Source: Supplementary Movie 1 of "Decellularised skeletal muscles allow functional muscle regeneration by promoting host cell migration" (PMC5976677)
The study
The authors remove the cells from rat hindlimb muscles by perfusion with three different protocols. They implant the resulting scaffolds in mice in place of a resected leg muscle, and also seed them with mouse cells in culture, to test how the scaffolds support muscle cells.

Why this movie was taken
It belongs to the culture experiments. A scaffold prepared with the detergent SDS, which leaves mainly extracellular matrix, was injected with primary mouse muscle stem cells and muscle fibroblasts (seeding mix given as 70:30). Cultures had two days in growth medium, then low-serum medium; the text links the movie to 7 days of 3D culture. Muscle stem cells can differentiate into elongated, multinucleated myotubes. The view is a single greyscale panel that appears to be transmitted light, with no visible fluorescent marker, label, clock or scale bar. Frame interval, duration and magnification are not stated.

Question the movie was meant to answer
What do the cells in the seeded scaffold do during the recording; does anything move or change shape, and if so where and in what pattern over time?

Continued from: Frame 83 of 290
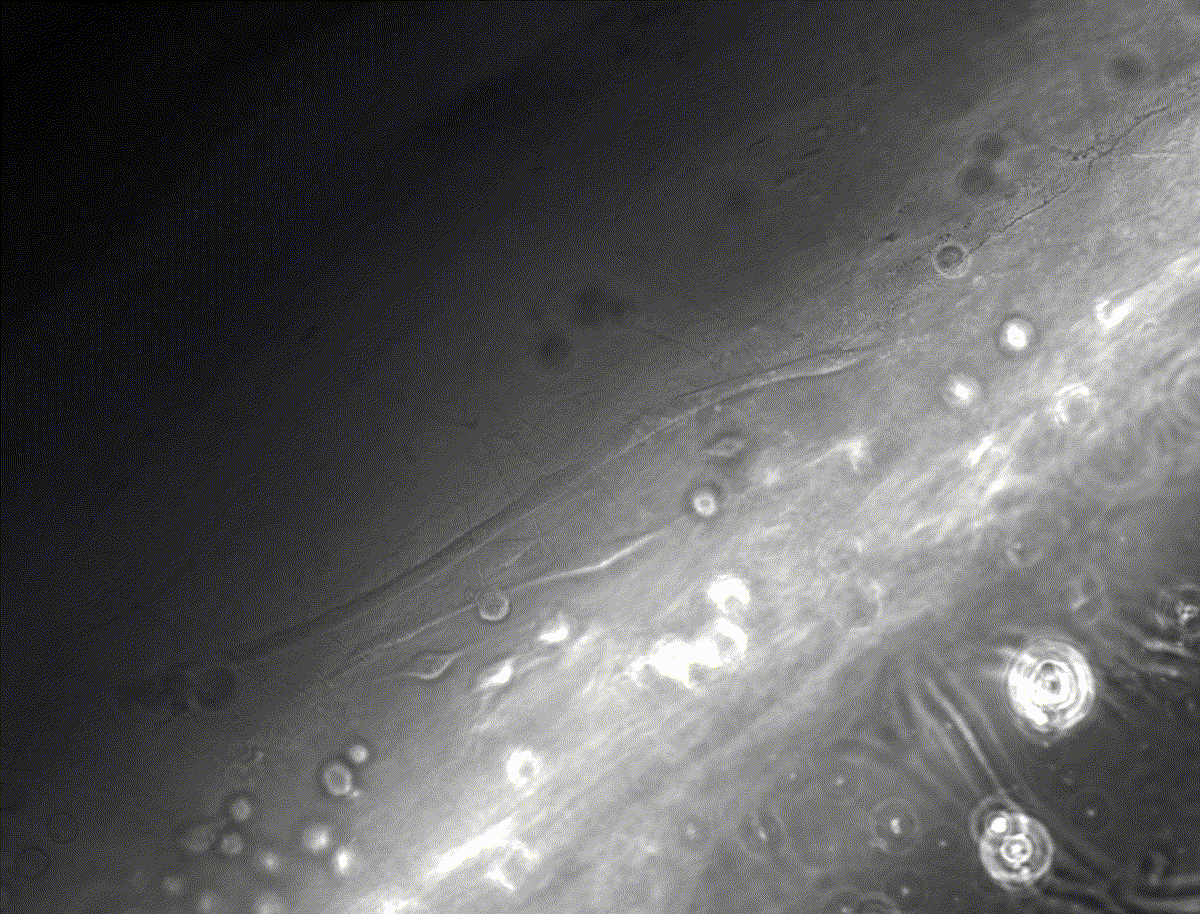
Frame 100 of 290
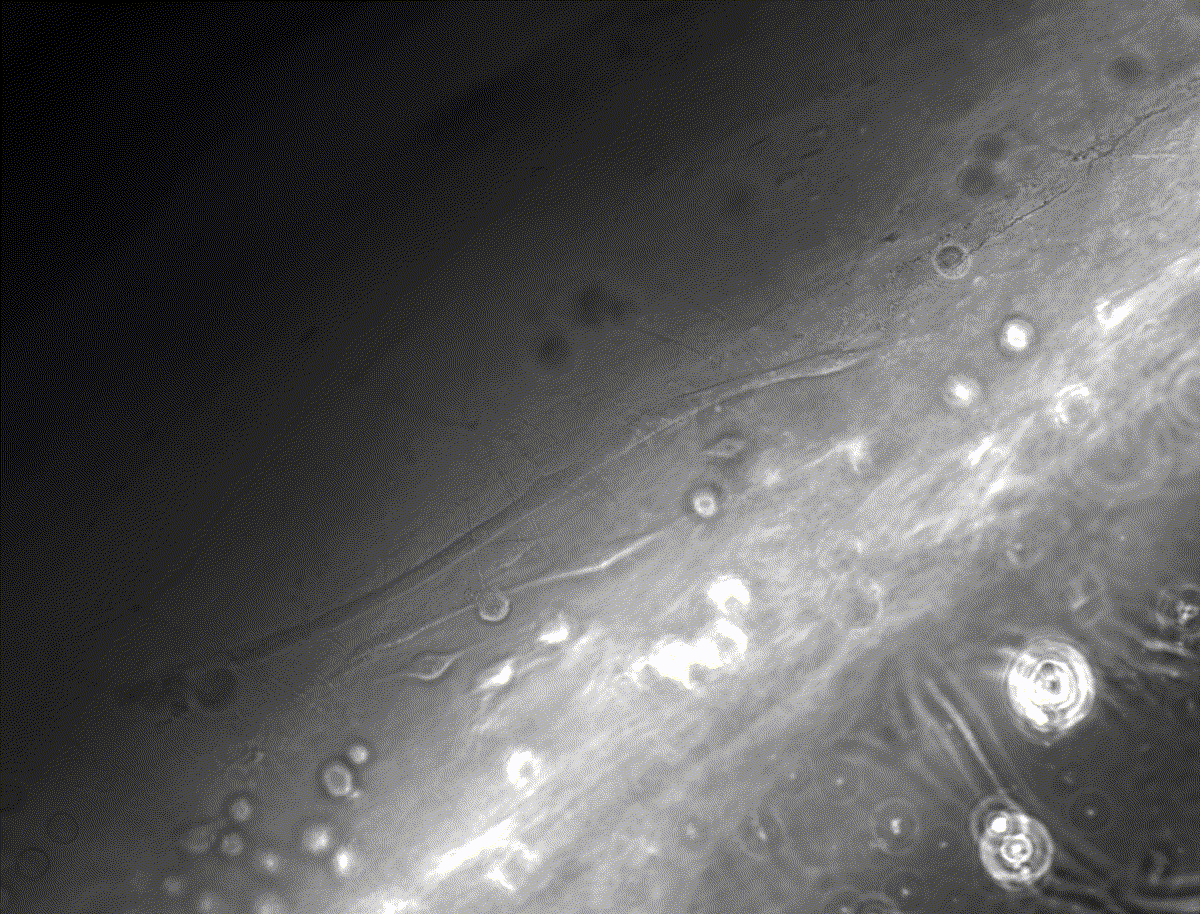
The long myotube twitches three more times, at about frames 85, 91 and 96, and is at rest at frame 100. The contractions are among the largest so far, so there is no sign of fatigue or of the cell tearing loose from its attachments. Every one has the same form: both ends converge, the end with the dark bodies moving farther, and the curve straightens and then relaxes.

The repeat of one fixed pattern points to a single contractile cell held at the same anchorage points, and is hard to explain by strands swaying in the medium, which would not shorten and lengthen the cell at a constant phase. Between twitches it returns to the same resting length, so calcium is presumably cleared each time. Spindle cells close by are tugged in step. The thinner neighbour makes no separate contraction, perhaps because it is less mature or not electrically coupled to the long myotube.

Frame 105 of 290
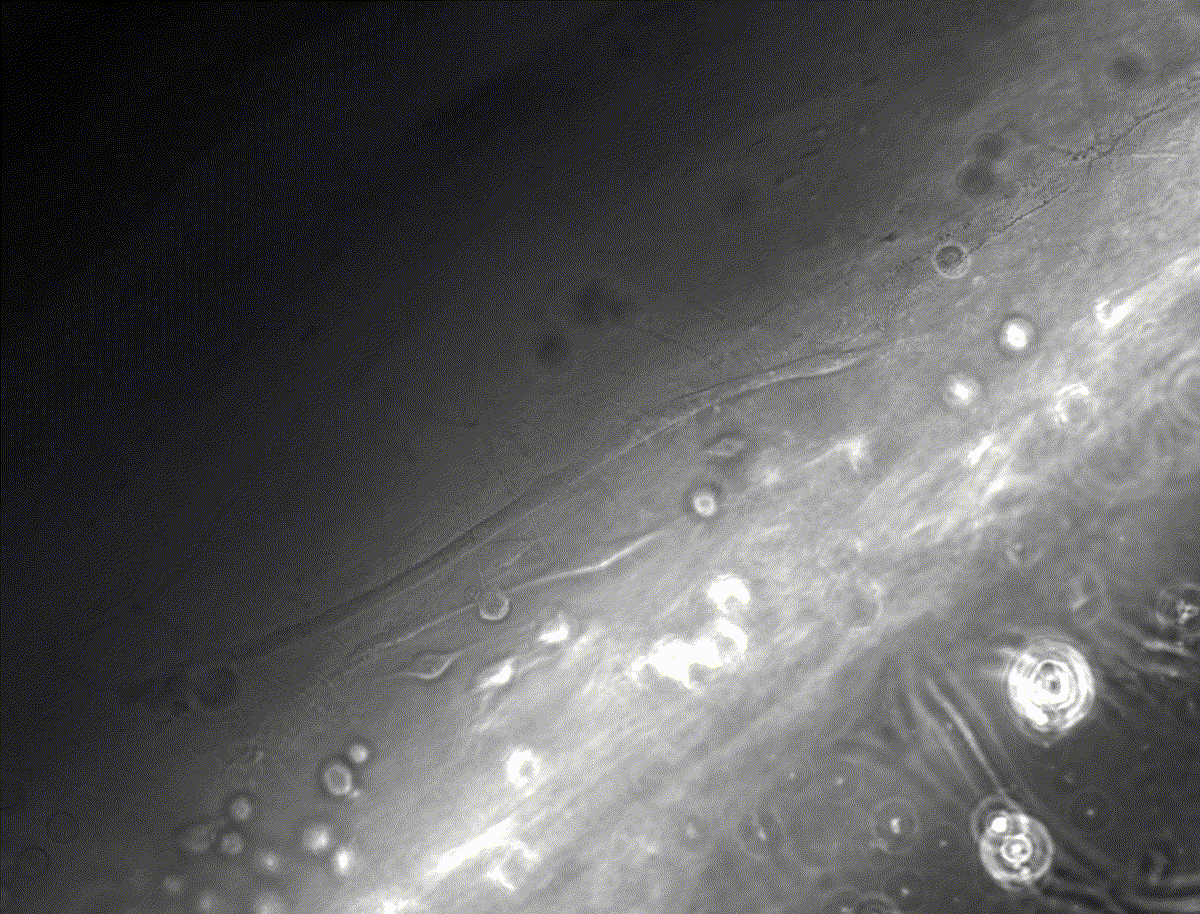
The long myotube is caught in one more twitch: it rests through frames 101–103, contracts at frame 104 and is already relaxing at frame 105, with about a quarter of the shortening still present. The subtle altered edges and crossing strands at the last frame are therefore the tail of a contraction. Shortening is small, about 0.6% of the cell's length, probably because firm attachments and stiff collagen resist it, so most of the effort goes into tension rather than movement.

The preceding rest was about eight frames, again longer than the commonest spacing, so excitation stays irregular. The thinner presumed myotube, the rounded cell against it and the spindle cells are displaced only slightly, in step with the twitch, as passive passengers on the matrix.

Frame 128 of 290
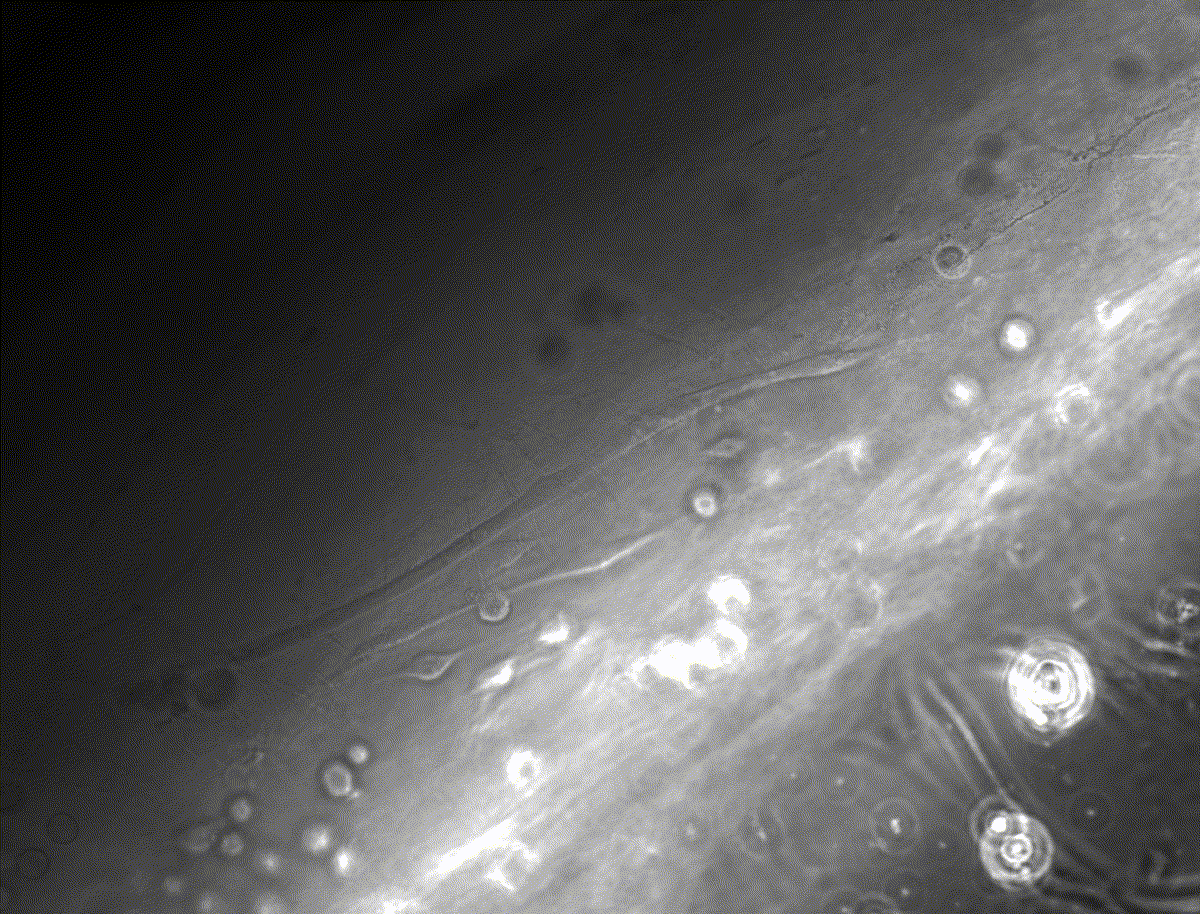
The long myotube twitches three times more, at about frames 111, 117 and 123, six frames apart, and is relaxed at frame 128. Firing is more regular than before, although the run is too short to call a pacemaker. Each contraction draws both ends inward and straightens the curve, and each is followed by full recovery. The cell's shape at frame 128 is therefore its resting shape, not a contracted one.

The fine strands crossing the cell and the thin matrix face around it move with the twitch and return, so they are mechanically attached to it or embedded in the same sheet. Displacement falls off across the matrix band, and the ringed bodies and folds beyond it do not follow the twitches. This local spread shows that the matrix transmits force for some distance while damping it, as collagen around fibres does in living muscle.

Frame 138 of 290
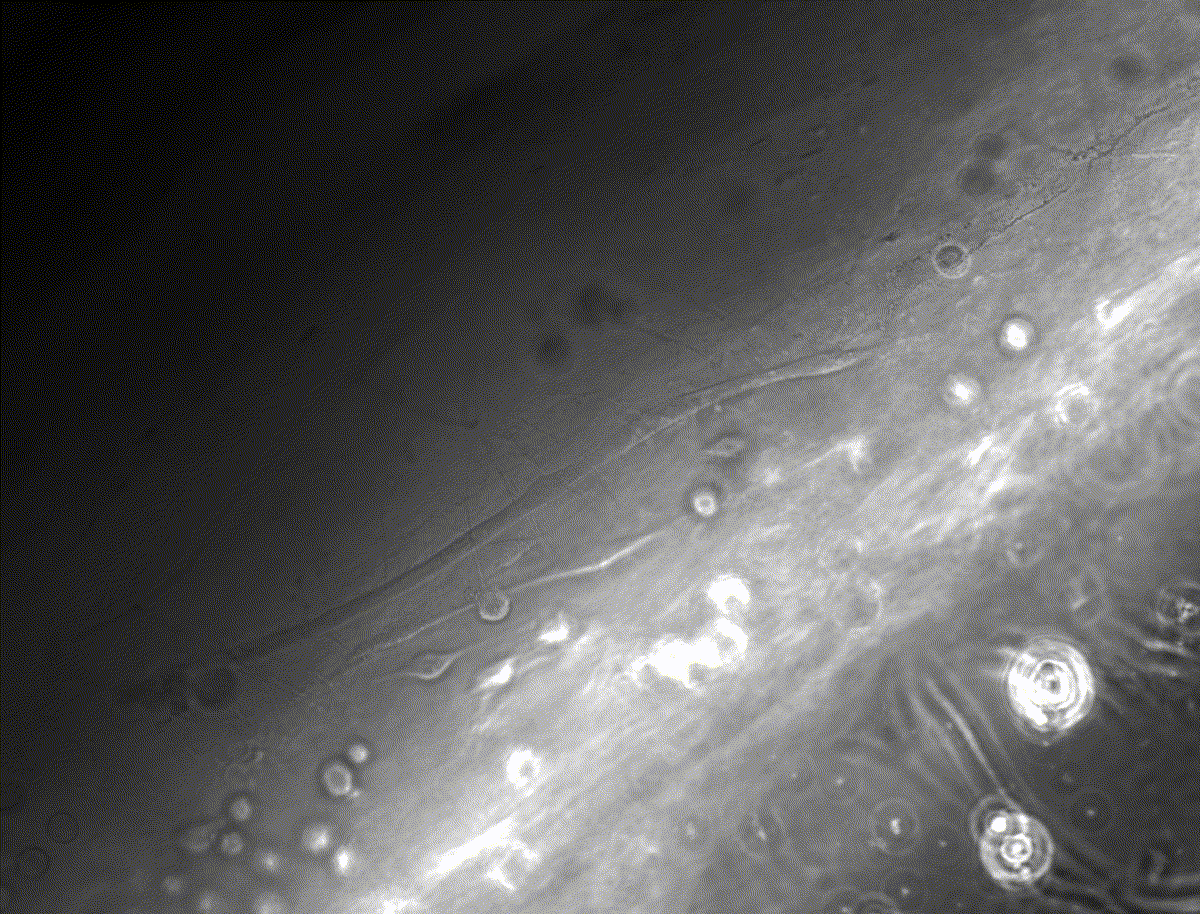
The long myotube twitches twice, at frames 129 and 135, and each contraction has relaxed fully before frame 138. The cell starts and ends this interval at rest with the same length and curve, so comparing its end frames alone conceals two complete cycles of shortening and recovery. The spacing of six frames continues the rhythm of the previous stretch.

At each contraction the dark bodies at one end move inward and then back out, the opposite tip makes a smaller counter-movement, and the cell's two halves straighten toward each other. The thinner neighbour, its rounded cell and the nearest spindle cells are drawn slightly in the same rhythm and then released. They do not shorten on their own, so activity remains that of one myotube pulling on a shared elastic matrix.

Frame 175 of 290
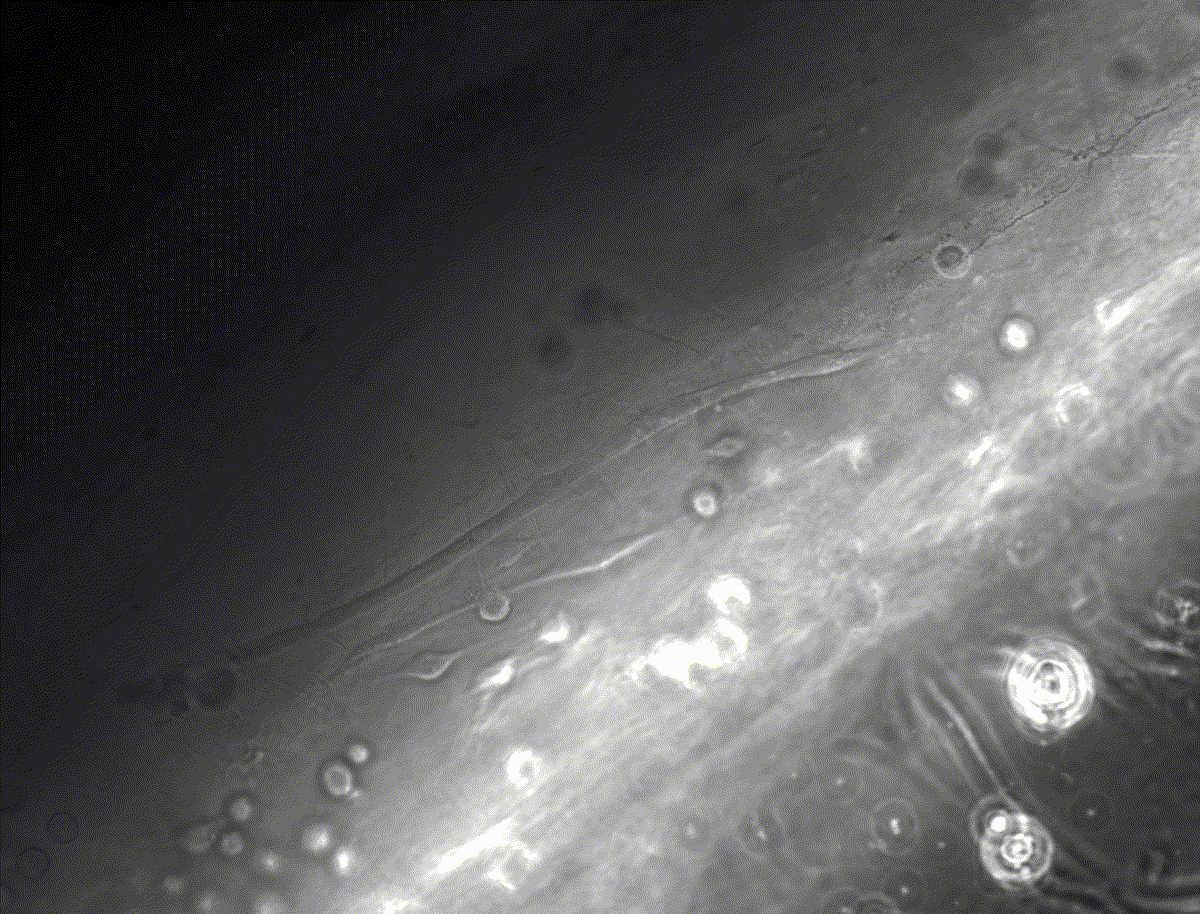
The long myotube keeps firing, with twitches at about frames 142, 147, 154, 157, 164 and 171, and is at rest at frame 175. Two of them come only three frames apart, yet the cell relaxes between them, so they do not fuse into a sustained contraction. Elsewhere the gaps are five to seven frames. In other muscle, twitches summate when a new calcium release comes before relaxation is complete; here relaxation is quick enough to keep them separate.

The twitch at frame 171 looks smaller than most, either because less of the cell's contractile machinery was activated or because its peak fell between frames. The wider matrix face around the myotube moves with each twitch, which explains the altered streaks away from it: the cell pulls on the sheet. The spindle cells and thinner neighbour remain passive, and the folds beyond the band do not respond.

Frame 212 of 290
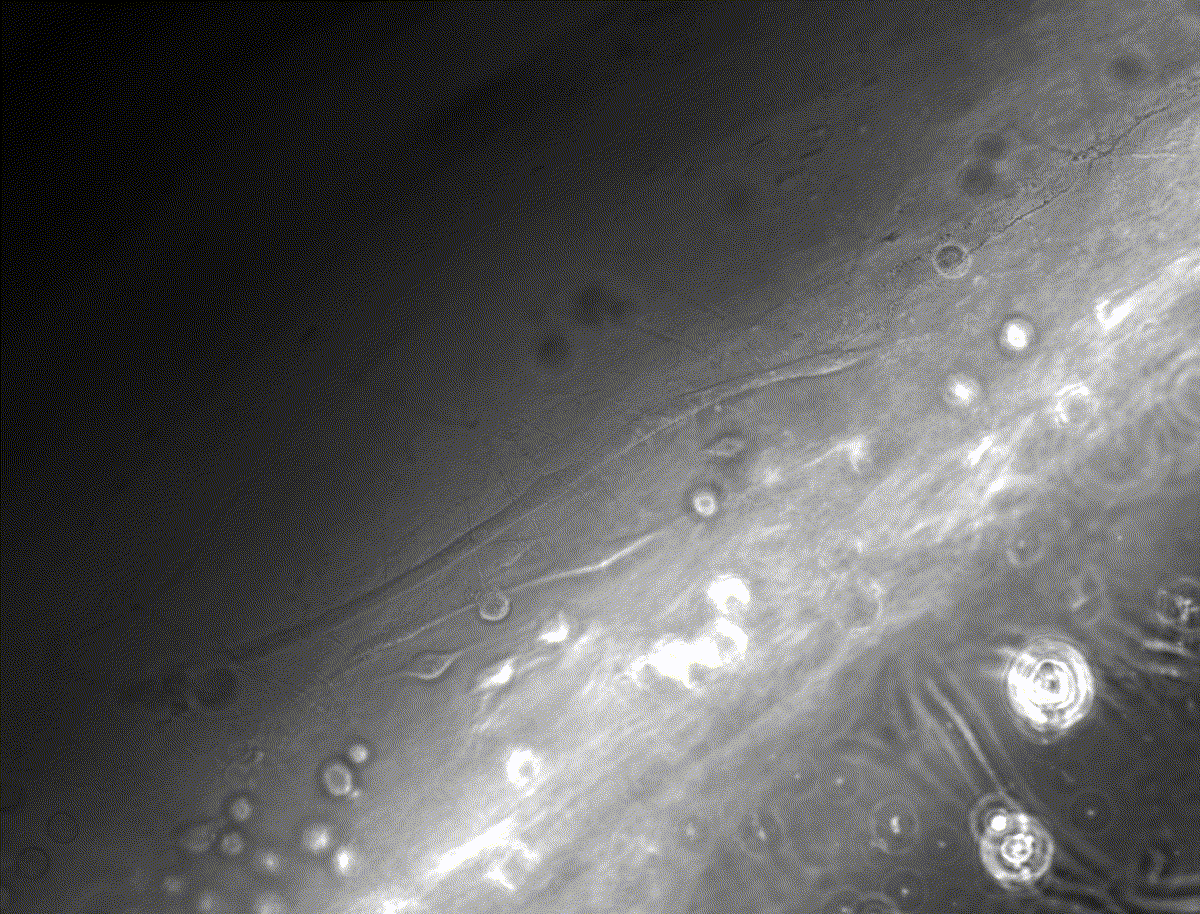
The long myotube twitches six times, at about frames 178, 184, 189, 197, 203 and 208, then rests at frame 212. Most gaps are five or six frames, with one pause of eight. Shortening stays at about half a percent of the cell's length and is as strong as near the start, so the contractions persist without visible fatigue, detachment or progressive shortening of the cell.

The cell's end beside the dark bodies still moves farther than the opposite end, so the inequality in anchorage has not changed. The thinner presumed myotube, the rounded cell against it and the spindle cells are tugged slightly in step, whereas the folds and ringed bodies beyond the far edge of the band are not. The pull therefore spreads through the nearby matrix but dies away across the band. Almost three quarters of the way through, this is a contractile myotube working on a stable, elastic support.

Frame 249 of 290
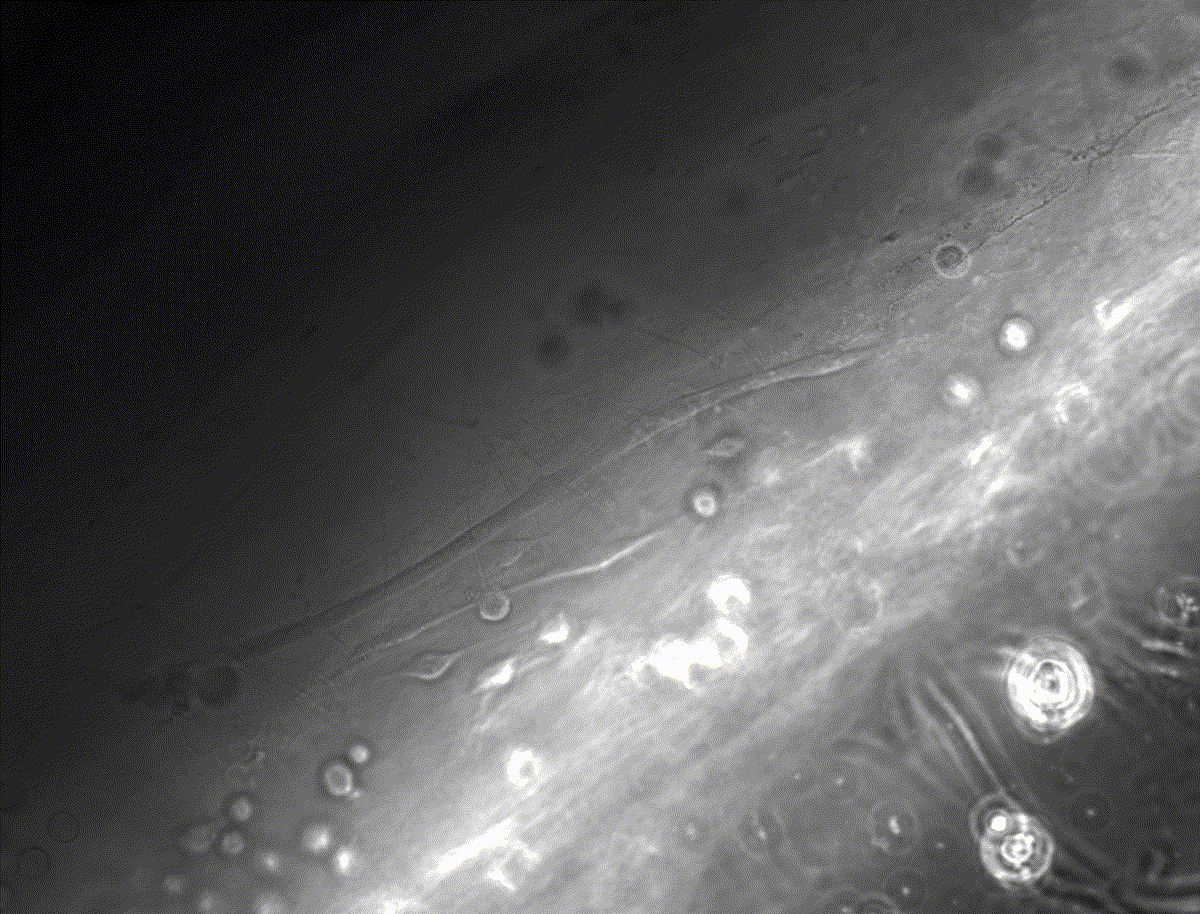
The long myotube has twitched six more times, at about frames 213, 220, 224, 233, 239 and 245, and frame 249 catches it starting another. Its ends have drawn together since frame 248, its curve is straighter and the fine strands crossing it are pulled with it. The slimmer, smoother look is thus the contracted, tensed form; the cell is shortening here, not easing out of a twitch.

Gaps range from four to nine frames, so the rhythm is still irregular. That would suit spontaneous depolarisation reaching threshold at variable times, or varying recovery of calcium stores; neither is visible. The thinner neighbour, its attached rounded cell and the spindle cells are only dragged along slightly. Most of the scaffold is thus loaded by one active cell, with no sign of other myotubes beating in coordination with it.

